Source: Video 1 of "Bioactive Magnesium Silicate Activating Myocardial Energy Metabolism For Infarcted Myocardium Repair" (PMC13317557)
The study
The authors mix magnesium silicate nanoparticles of different shapes into a gelatin methacryloyl (GelMA) hydrogel ink, print it with heart muscle cells into patches, and test how the particles affect the cells and, in animals, infarcted hearts.

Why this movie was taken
It belongs to the first step, choosing a particle dose, with hollow nanospheres (NS) as the representative shape. Cardiomyocytes from 1 to 3-day-old Sprague-Dawley rats were printed in a macro-porous grid (in vitro patches: 8 mm diameter, 0.7 mm high, filaments 1.2 mm apart). Eight panels: columns are GelMA (no particles), 2NS-, 4NS- and 6NS-GelMA (2, 4 and 6% nanospheres relative to GelMA mass); rows are day 4 (top) and day 7 (bottom) of culture. It appears to be ordinary transmitted-light microscopy; no fluorescent marker is mentioned, and the pink colour is not explained. Frame interval, playback speed and scale are not given.

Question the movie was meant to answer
Does each patch contract, and does any movement differ with nanosphere dose or day of culture?

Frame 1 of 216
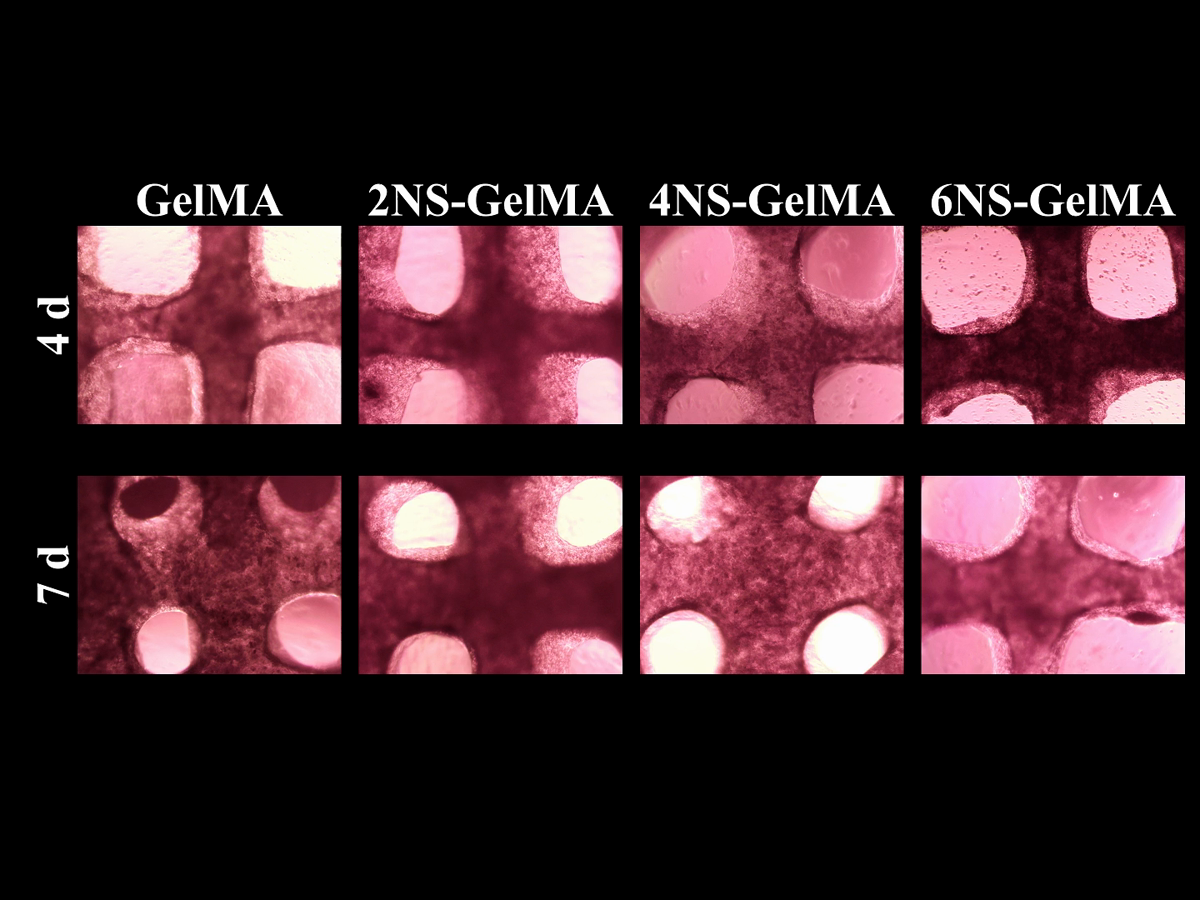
Each patch is a small, artificial piece of heart muscle: neonatal rat cardiomyocytes held in a gelatin-based grid whose open pores let medium reach the cells. In other work, such cells attach to gelatin's adhesion motifs, spread, rebuild their sarcomeres and join through cadherin junctions and connexin-43 gap junctions. Spontaneously depolarising cells then trigger their neighbours, calcium enters and is released from internal stores, and actomyosin shortening pulls on the gel. Visible beating therefore needs live, excitable cells, electrical coupling and a matrix soft enough to deform. Nanospheres could alter any of these, perhaps by releasing magnesium and silicate ions or by changing gel mechanics; the movie tests only the outcome, motion.

At this moment all eight patches keep continuous filaments around open pores. The filaments are dense and granular, consistent with many embedded cells, and thin to a paler, speckled layer at many pore margins, where less material blocks the light. Individual cells and sarcomeres cannot be resolved. Several day 7 pores, especially without particles and at 2 and 4%, look smaller and rounder than at day 4. Cell-driven gel compaction or swelling might explain this, but so might printing variation or a different field. One still cannot show whether any patch is beating or resting, so this frame serves as the positional reference.

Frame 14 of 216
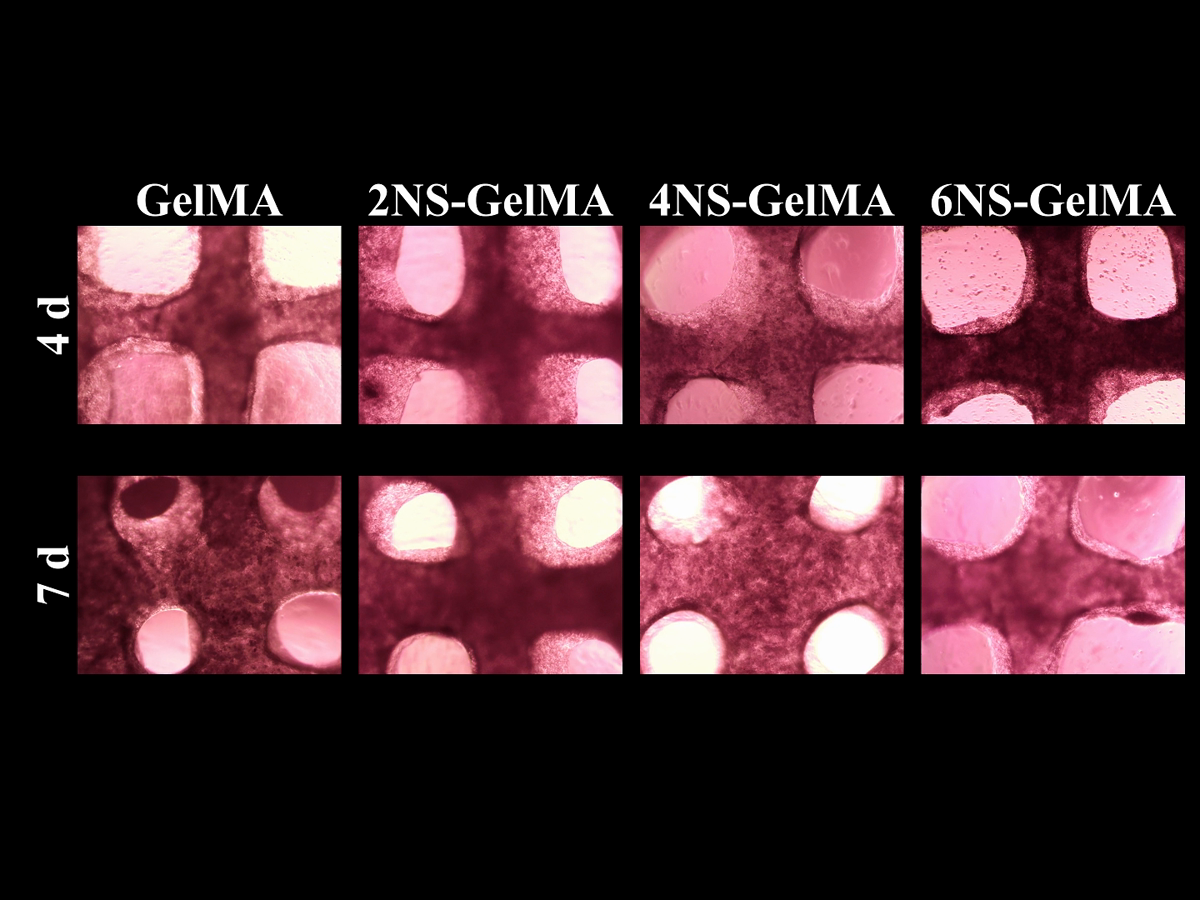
The day 7 patch with 2% nanospheres is beating, and it was already displaced in the starting frame. Its upper pores have moved back by frame 4, swing again by frame 11, the left one toward the filament between them and the right one away from it, and are about halfway back by this frame. Both margins of the left pore move equally and the lower pores follow, so a broad stretch of grid is pulled together. Embedded cardiomyocytes best explain this: calcium rises, crossbridges shorten the cells, and the stretched gel recoils as calcium is cleared.

Most other patches move too, but less. At day 7 the particle-free, 4% and 6% grids shift back and forth by well under half as much; at day 4 the 2% grid shifts about as far as these, 4% less and particle-free gel barely, while 6% shows none. They peak at different moments, so a shake common to the whole video is unlikely. Fresh images come only every three or four frames, so quick events are blurred in time and, without a time scale, no rate can be given.

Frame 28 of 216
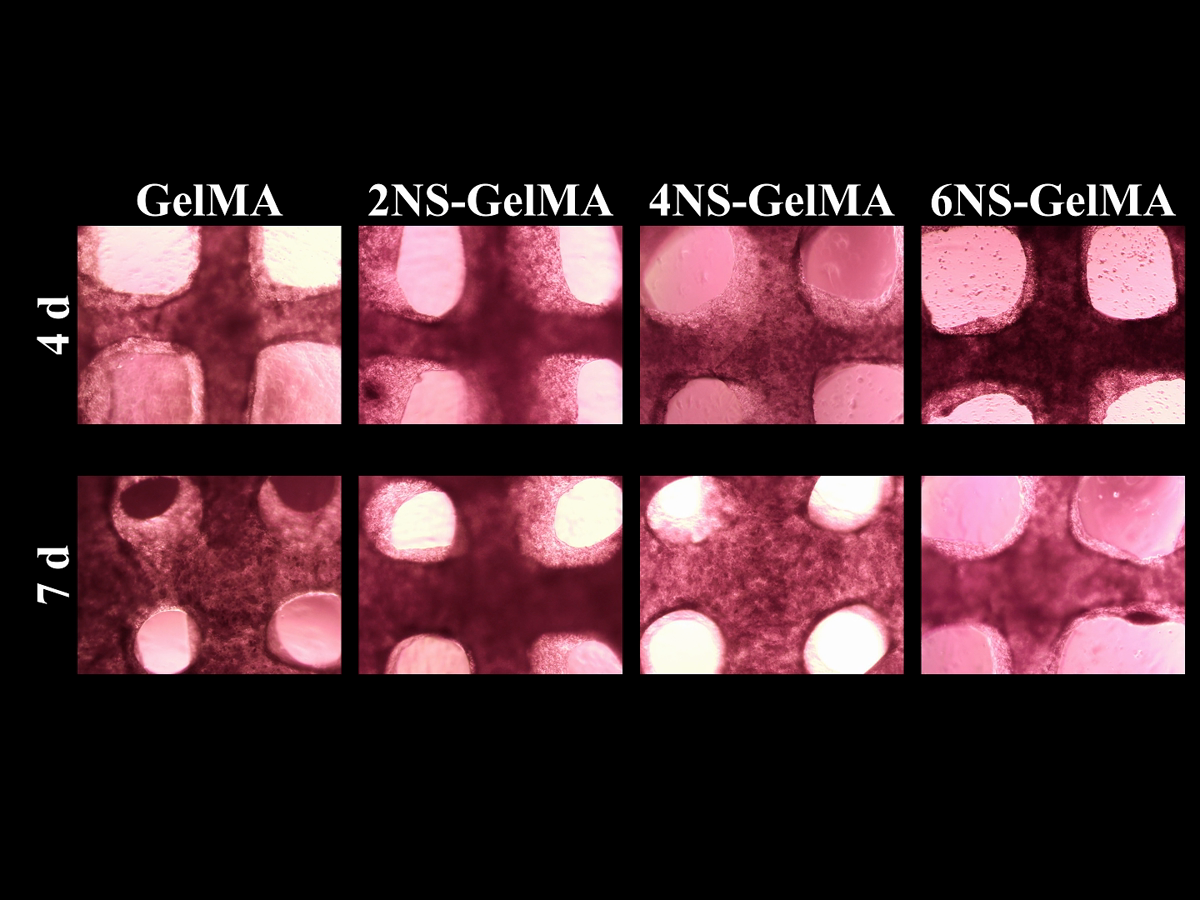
The day 7 patch with 2% nanospheres finishes relaxing by frame 18 and completes another full beat. Both upper pores have swung sideways by about frame 21, lie further from the lower pores by 25, and are back by this frame. The three displacements so far are roughly ten to twelve frames apart, which suggests steady pacemaking: the fastest spontaneously depolarising cells probably fire, and excitation spreads to coupled neighbours before calcium is pumped away and the gel recoils. The sideways swing comes slightly before the shift away from the lower pores, so different parts of the tissue may pull at slightly different times.

The day 4 patch at 2% beats as well. Its pores shift along the filament between them, with displacements near frames 18 and 28, and travel a little under half as far as at day 7. The day 7 patch at 6% makes one slower swing, peaking near frame 21. With each patch keeping its own timing, shared vibration is a poor explanation. Day 4 at 6% stays almost still.

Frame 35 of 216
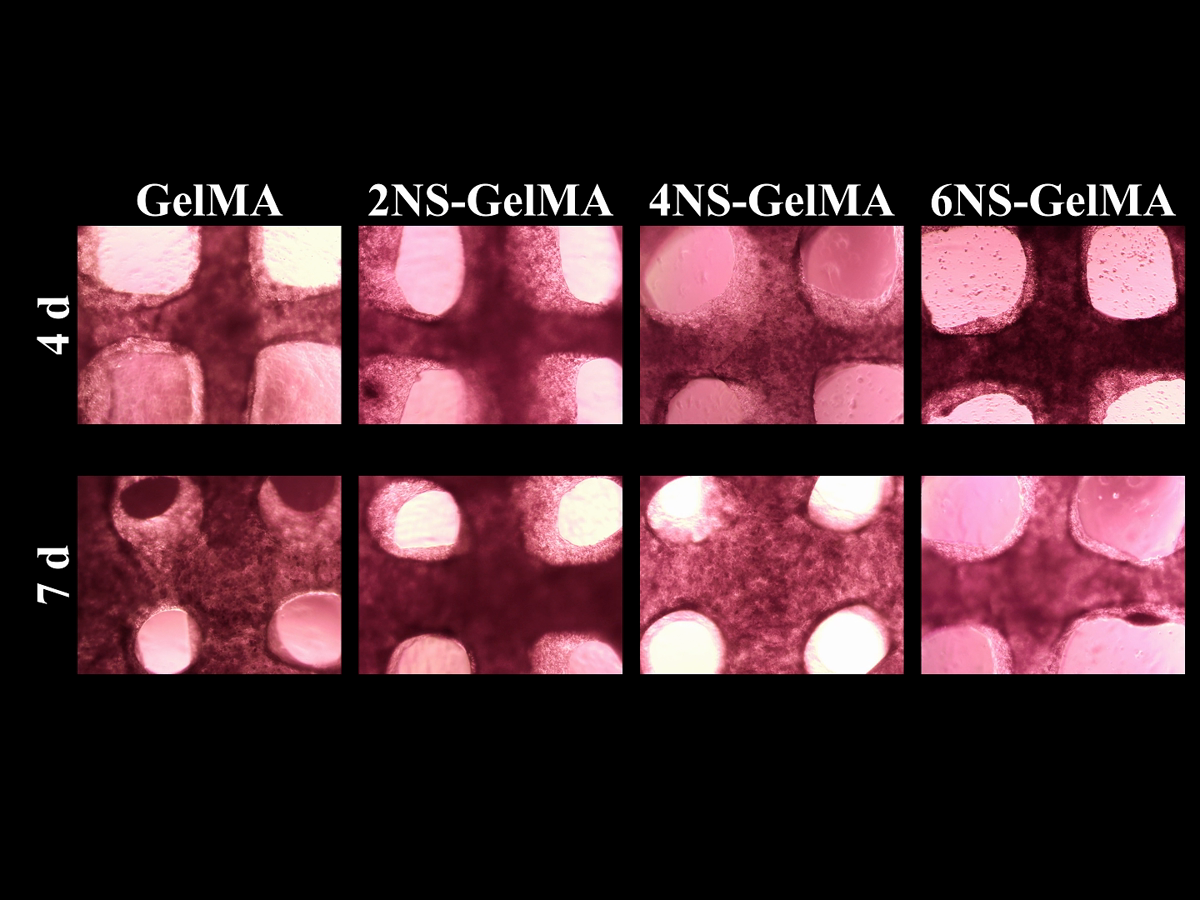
The day 7 patch with 2% nanospheres begins another contraction after a short quiet phase. Its upper pores lie at rest at frame 28 and creep slightly by 31. By this frame they have swung fully, the left one toward the filament between them and the right one away from it, with some movement away from the lower pores. The lower pores swing sideways as well, so the pull reaches across the field. A creep followed by a larger swing would fit a few early-firing cells starting to pull before coupled neighbours join, although so few images per beat leave this open.

The particle-free day 7 patch swings near frame 31, and the 4% patch does so at the same time, each by less than half the distance seen at 2%. The 6% day 7 patch is between the extremes of a slower swing. Cardiomyocytes are therefore shortening at every dose by day 7; what differs so far is how far the gel moves and how often.

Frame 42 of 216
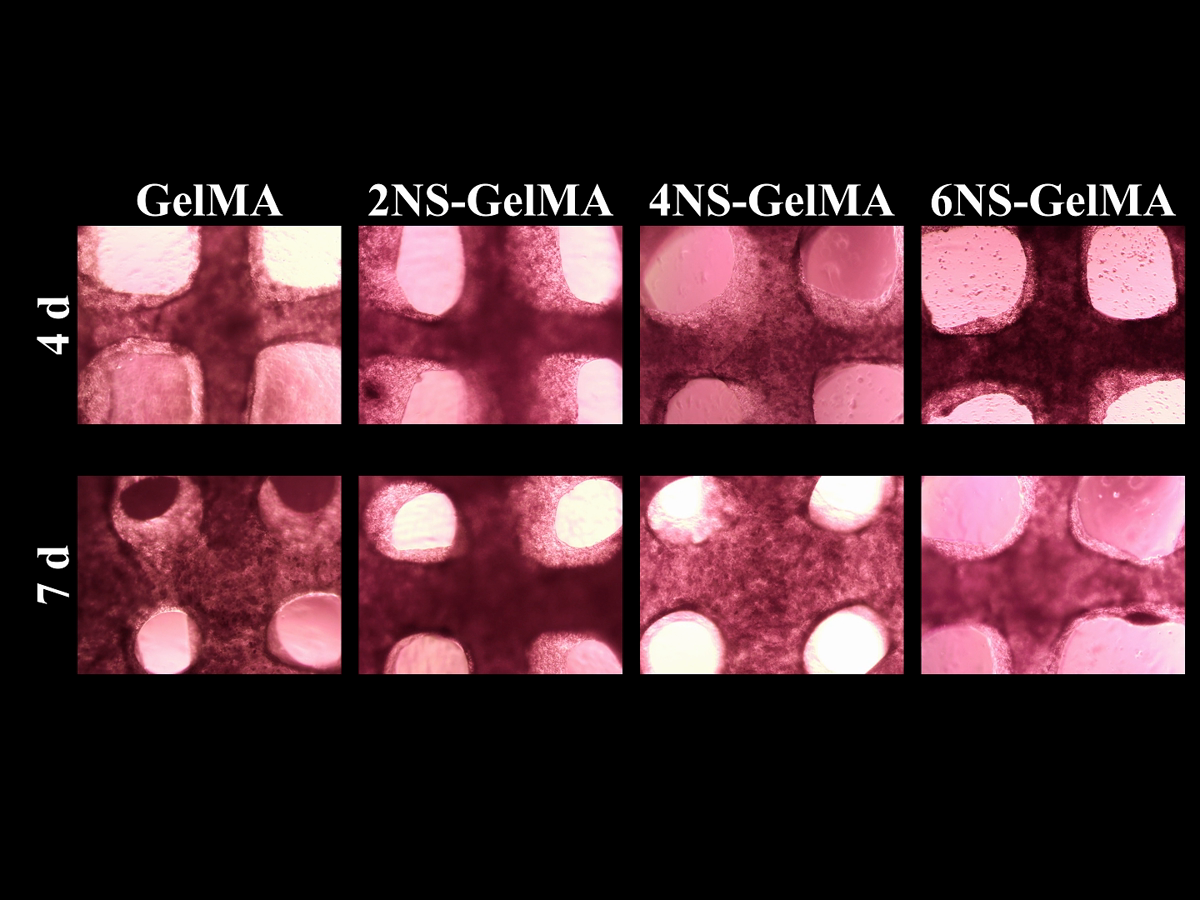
The day 7 patch with 2% nanospheres relaxes from the beat under way at frame 35. Both upper pores have largely returned by about frame 38 and are fully at rest by this frame. The lower pores return sideways with them, by about two thirds to nearly as much, but do not share the upper pores' drop back toward the middle of the grid. The gap between the rows therefore narrows as the tissue relaxes, which shows real deformation of the gel and not just a sliding picture. Release across all four pores together suggests that the cells are well coupled, probably through gap junctions, and that calcium falls in them at nearly the same time.

The particle-free day 7 patch also completes a cycle here, from its displacement near frame 31 to another near 42. Such cells can evidently beat in this gel without particles, so nanospheres are not needed for contraction. The day 7 patches at 4 and 6% keep moving on their own schedules.

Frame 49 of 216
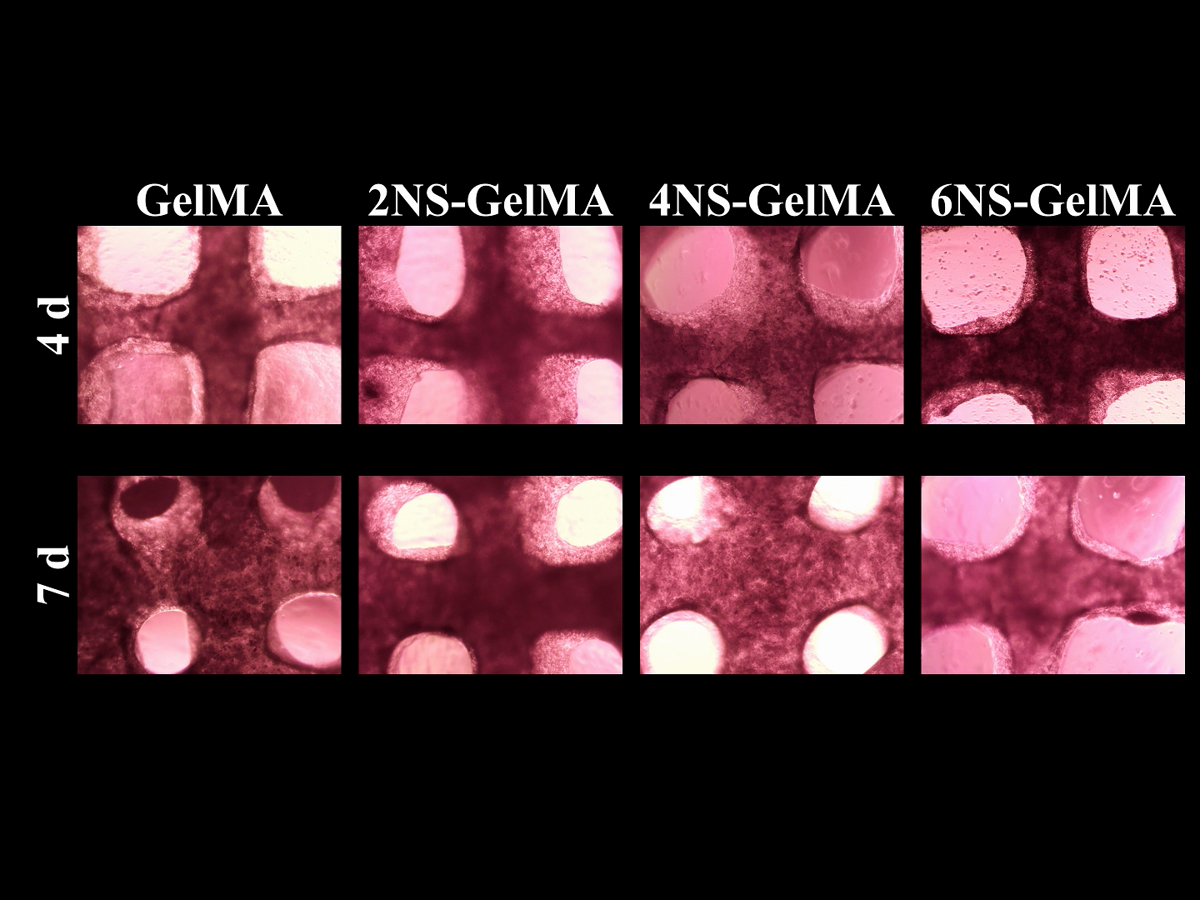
The day 7 patch with 2% nanospheres beats again. Its pores are at rest at frame 42, swing by 45 in the usual direction, and are partly back by this frame, with the upper pores still lying further from the lower ones. As before, the sideways swing leads and the shift away from the lower pores follows, so each point of the gel traces a small loop. A loop means that the pull changes direction during the beat, probably because some regions shorten slightly before others.

Onsets now recur about every ten to fourteen frames. Because a new image arrives only every three or four frames, that spread is what one steady rhythm would give, and it need not reflect irregular pacemaking.

The day 7 patch at 4% cycles faster, with displacements near frames 42 and 52 and less than half the travel. Different rates fit patches that each depend on their own dominant pacemaking cells.

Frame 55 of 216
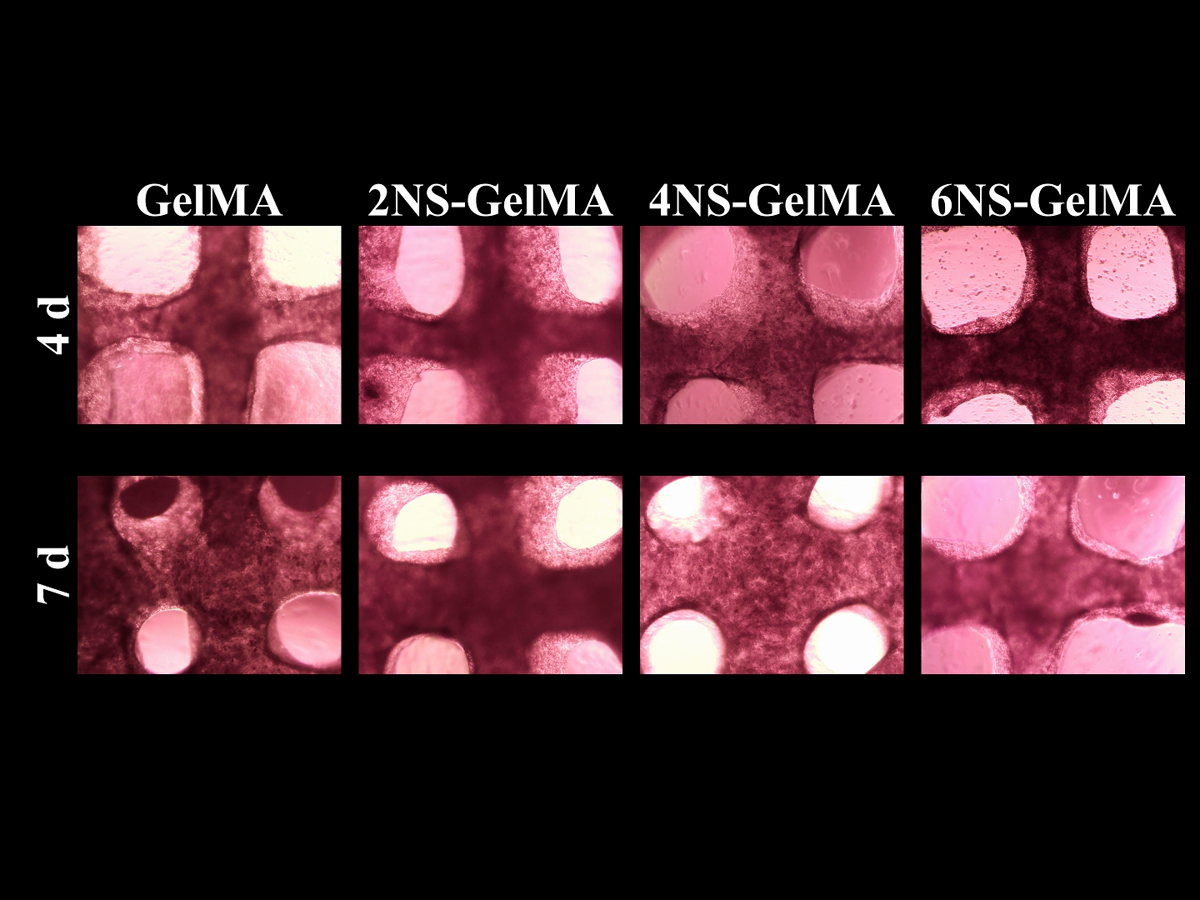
The day 7 patch with 2% nanospheres completes its relaxation and starts to move again. The pores are back at rest by frame 52. By this frame they have begun the next sideways shift, about a third of the full swing, and lie slightly closer to the lower pores. This small move toward the lower pores has come before earlier swings too. It may show one part of the grid being pulled first, before cells elsewhere reverse it, or just the last recoil of the gel. Either way the tissue spends little of each cycle truly still.

The day 4 patch at 4% beats too, but unevenly: the outer margin of its upper left pore jumps clearly while the rest of the field moves much less. Here a local cluster probably contracts strongly and drags a largely passive gel, as might be expected before neighbouring clusters have joined electrically. The day 4 patch at 6% still shows no definite beat.

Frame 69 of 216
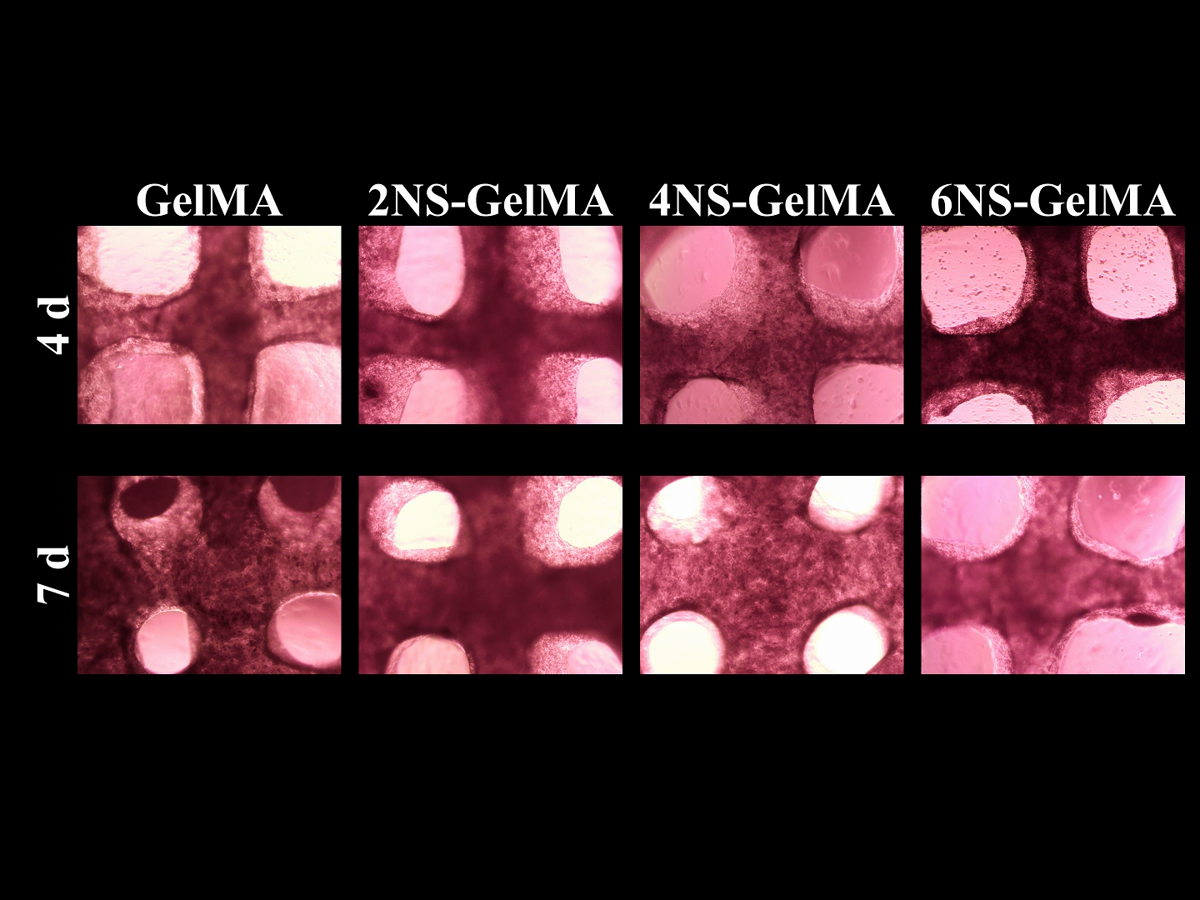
The day 7 patch with 2% nanospheres contracts twice here, with a full relaxation between. Its pores, already on the move, are fully displaced at frame 59, largely back by 62 and at rest by 66, then displaced again at this frame. The return takes longer than the swing out, which fits muscle: crossbridges engage quickly once calcium is released, whereas relaxation waits for calcium to be pumped back into stores and out of the cell.

The left pore is carried sideways with its two margins moving by equal amounts, so the pore itself hardly widens. The pull therefore seems to act over a region larger than one pore.

The day 7 patch at 6% makes a single slow cycle over about the same time, between displacements near frames 52 and 69, while the particle-free and 4% patches each complete more than one. The highest dose thus has the slowest apparent rhythm so far, perhaps because fewer or less excitable pacemaking cells drive it.

